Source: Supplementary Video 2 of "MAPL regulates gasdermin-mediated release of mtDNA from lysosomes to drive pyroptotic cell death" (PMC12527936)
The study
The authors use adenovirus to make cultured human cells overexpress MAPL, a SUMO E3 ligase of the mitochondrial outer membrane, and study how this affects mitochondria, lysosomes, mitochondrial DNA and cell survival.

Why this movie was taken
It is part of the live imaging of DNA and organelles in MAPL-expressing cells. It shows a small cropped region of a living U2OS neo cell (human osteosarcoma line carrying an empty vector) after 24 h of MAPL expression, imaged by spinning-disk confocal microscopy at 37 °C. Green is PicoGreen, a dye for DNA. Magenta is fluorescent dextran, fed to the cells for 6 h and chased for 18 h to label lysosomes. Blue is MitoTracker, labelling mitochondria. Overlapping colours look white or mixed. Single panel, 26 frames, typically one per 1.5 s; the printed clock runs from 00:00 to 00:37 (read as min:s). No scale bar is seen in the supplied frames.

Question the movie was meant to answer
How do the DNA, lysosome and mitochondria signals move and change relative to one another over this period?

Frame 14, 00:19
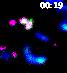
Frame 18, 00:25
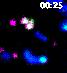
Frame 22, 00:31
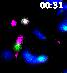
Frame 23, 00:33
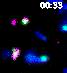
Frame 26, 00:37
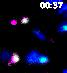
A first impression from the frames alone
A DNA-loaded lysosome is drawn out, breaks from its partner and runs, with PicoGreen ahead of dextran in one frame. Seen: the pair elongates (frames 19-20), is joined by a faint PicoGreen link in frame 21, and is separate in frame 22, when a round PicoGreen body lies ahead of an elongated dextran body. The signals largely overlap again in frame 23. Inference: motor pulling against a tether, then release, fits best. Sequential channels are the leading explanation for the split, since PicoGreen also leads MitoTracker in the moving mitochondrial tip. But the two signals differ in shape and are almost fully apart, so a DNA-rich compartment leading or towing a dextran-rich one is possible, as is division of a fused lysosome.

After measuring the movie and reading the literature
DNA ahead of its lysosome: probably camera delay
One DNA-containing lysosome leaves its partner and moves about 1.6 µm in under 3 seconds, and the single frame in which its DNA seems to travel ahead of it is probably caused by the colours being photographed one after another, although that delay was not measured directly between these two colours.

The tests that would settle this, the recorded channel times, simultaneous cameras and a membrane marker, cannot be run here, and one substitute test came out against the reading, as set out below.

After a day of MAPL expression some lysosomes carry DNA. In this movie two touching DNA-positive lysosomes part: the lower one is drawn away in frames 19-21 and by frame 23 has moved about 24 px, or ~1.6 µm at the Fig. 4d scale, in under 3 s. The partner stays put. That is one event.

In one frame, 22, PicoGreen lies about 6 px ahead of dextran along the run. In frames 21, 23 and 24 the two agree to 0.7 px along the axis, and the partner is aligned in frame 22. The split is real in the pixels and is not a picture shift.

The likeliest reading is one moving object photographed in one colour and then the other. The Methods name one camera and ~1.5 s per frame; sequential exposure is inferred. In Video 3 PicoGreen follows MitoTracker by 0.44 frame (CI 0.32-0.57), by a method that recovers injected lags; the main movie agrees in sign but not significantly (0.28, CI -0.11 to 0.53). A single object reproduces both colours in frames 21-23 if PicoGreen follows dextran by 0.3-0.6 s, but start and stop times were free. The long dextran shape matches motion blur. A second running lysosome, in Video 3, shows a clear lead in its fastest frame, which is faint and near the edge; its other two frames are little above its resting offset. In all, a clear lead appears in 2 of 6 fast frames, once in each of 2 runs.

Against this, red-green regression found no positive lag in the runs and a negative value for the resting pair (-0.28, CI -0.71 to -0.07). Simulation shows the test misses lag in jumping spots, but does not explain the resting pair. Video 1 shows no green lag (0.01). I therefore put sequential exposure at about 0.8 and a leading DNA compartment at about 0.1.

Fig. 4d already pictures the parting, at 30 and 37.5 s, and omits the 31 s frame. Label displacement by non-simultaneous imaging is known (PMC3984138), as are lysosome detachment and fission. Nothing new is left beyond this instance.

Seen: stretch, parting, run and a one-frame split. Untested: motor pull, tether, release, and whether two lysosomes parted or one divided. For these two runs, colour separation at speed should not be taken as DNA leaving a lysosome.

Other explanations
A) A DNA-rich compartment leads or tows a dextran-rich one: needs overlap in frame 21, 6 px apart in frame 22, overlap in frame 23. Not excluded by one frame, and the contrary red-green regression keeps it open; ~0.12. B) Fission of one fused lysosome rather than parting of two touching ones: the pair is two-lobed from frame 1 and has no membrane marker; bears on the parting, not the split; ~0.25, cannot be decided. C) Chromatic or stage shift: rejected, the partner is aligned in frame 22. D) DNA leaving and re-entering the lysosome: PicoGreen sum 5612, 7463, 9127 in frames 21-23 (clipped) shows no loss; ~0.03. E) Spliced frame: clock and other objects are continuous; unlikely.

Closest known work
Nearest: PMC3984138 (opened, passages): non-simultaneous imaging of fast vesicles displaces two labels; same artefact, different cargo. Left as new: only this instance, on a DNA-loaded lysosome. PMC8186482 (opened, passages): kiss-and-run and tethered late endosomes/lysosomes; similar contact and detachment, no DNA. PMC8610251 (opened, passages): lysosome fission and motility; no DNA cargo. PMC11188082 (opened, passages): LRRK2-driven lysosome tubules resolve into mobile vesicles; those tubules lack lysosomal membrane markers, the body here is dextran-filled. PMC3091875 (opened, passages): endosome fission precedes motility; early endosomes. PMC11970507 (opened, passages): mtDNA turnover through endosomes/lysosomes; no such separation in passages read.

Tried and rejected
A sliding-patch lag analysis gave no output. Red-green regression gave no positive lag in the main run, all main lysosomes or Video 3, and a negative value for the resting pair; simulation explains the null for jumping spots but not the negative value. Other green-versus-mitochondria or GAL3 values were mixed: Video 1 lag 0.01 (CI -0.14 to 0.19), Video 4 0.15 (CI 0.01 to 0.30), and main frames 1-9 and 15-25 uninformative. Chromatic shift rejected. MitoTracker timing in the mover is unusable because magenta display puts dextran in the blue channel. Text searches of the Reporting Summary and Peer Review gave no match, so some pages were viewed as images.

